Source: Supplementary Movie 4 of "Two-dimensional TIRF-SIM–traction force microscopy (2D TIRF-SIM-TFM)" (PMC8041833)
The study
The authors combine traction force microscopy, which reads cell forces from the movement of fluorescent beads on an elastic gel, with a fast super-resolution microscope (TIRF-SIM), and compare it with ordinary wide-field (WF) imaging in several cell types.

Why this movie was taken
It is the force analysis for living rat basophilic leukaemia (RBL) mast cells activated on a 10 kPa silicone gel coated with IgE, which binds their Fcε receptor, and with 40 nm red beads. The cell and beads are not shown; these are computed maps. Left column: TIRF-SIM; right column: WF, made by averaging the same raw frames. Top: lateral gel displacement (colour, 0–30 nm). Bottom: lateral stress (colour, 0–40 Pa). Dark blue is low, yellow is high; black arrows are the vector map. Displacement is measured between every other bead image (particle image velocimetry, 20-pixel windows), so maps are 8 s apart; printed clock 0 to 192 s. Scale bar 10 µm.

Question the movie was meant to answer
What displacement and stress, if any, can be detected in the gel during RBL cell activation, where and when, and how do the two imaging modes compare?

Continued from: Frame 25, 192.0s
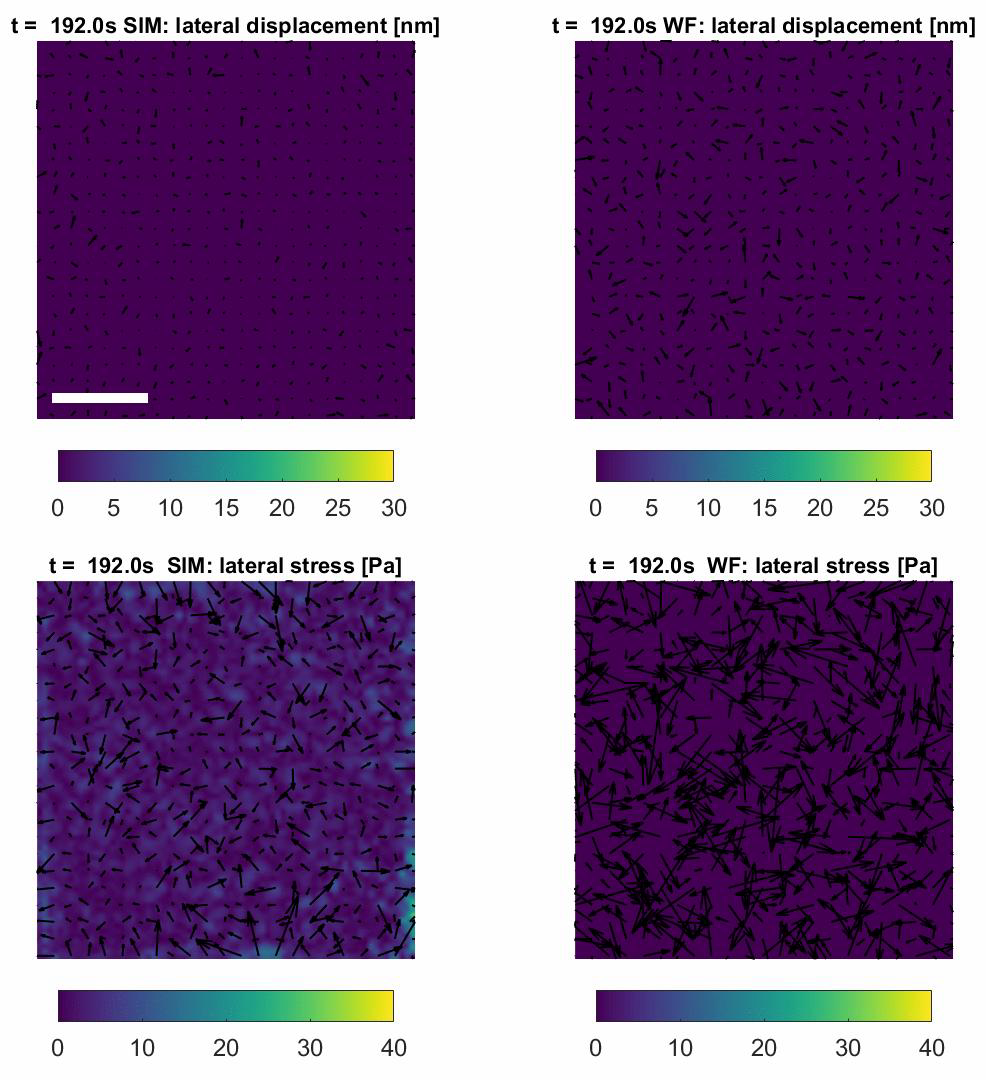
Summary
An RBL mast cell whose Fcε receptors bind gel-anchored IgE is expected, from other work, to signal through Lyn and Syk and rebuild its actin cortex. The maps here show only gel, but the authors' actin movie of the same cell shows it already spread and wholly inside the field, with an outer lamella and a ring of bright actin clusters around an actin-poor centre, as in an earlier RBL study (PMC6405992). Displacements most likely measure each image against the last one. From 0 to 56 s, gel at upper left and on the lower side of the ring lay roughly 10–15 nm toward the cell centre, then eased, largely by about 100 s. From 72 to 88 s, SIM stress on the left of the ring formed an opposing pair: inward under the lamella, outward at the ring's inner edge. The inner site remained leftward at 96–104 s, and the outer one pulled inward again at 120 s. Gel along the top moved inward at 112–136 s and 168–176 s together with bare gel and loss of bead sharpness, so a focus or magnification change is likely. The 192 s zero is probably a self-comparison.

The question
The movie answers partly. Local displacements of about 10–15 nm and stress spots of about 20–40 Pa can be detected under the cell, best supported by both modes at upper left (0–48 s), at the inner left edge of the ring (96–104 s) and under the left lamella (120 s). These are probably weak cell traction, because they lie beneath the cell, two of them oppose each other across the ring, and bead shifts in both modes agree in direction. None is secure: the cell was still attached in the reference image, activation time is not shown, and both modes share raw frames and drift. SIM is usually quieter, most clearly at 96, 160 and 168 s. WF noise generally rises as its beads lose sharpness, although the 160 s failure is an exception. SIM has its own probable errors, such as the band at 0 s and the left-edge patch at 48 s, both extending over bare gel, and the right-hand spot at 168–176 s, about 3 µm outside the cell.

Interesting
First, the inward offsets at upper left and below the ring decline over about 100 s while the cell's contact area does not shrink. Contacts may hold tension and let it go as actin is rebuilt, but gradual drift toward the reference image is possible. Confidence is moderate to low; a reference taken after cell removal, with cell-free gel imaged alongside, would test it.

Second, the gel is pulled in opposite directions across the left side of the actin ring, about 5 µm apart. This could be a small contractile unit spanning the ring. In earlier RBL work myosin II was sparse until the actin network reassembled (PMC6405992), so actin flow alone might do it. Confidence is low to moderate; imaging myosin II and labelled Fcε receptors, with and without blebbistatin, would separate these.

Third, the inward motion along the top recurs twice and could be mistaken for pulsed contraction. Cortical waves do occur in stimulated immune cells (PMC5762918), but here the whole field shrinks by about 0.1%, so optics are the better explanation. Confidence is moderate to high; tracking focus and bare-gel beads would test this.

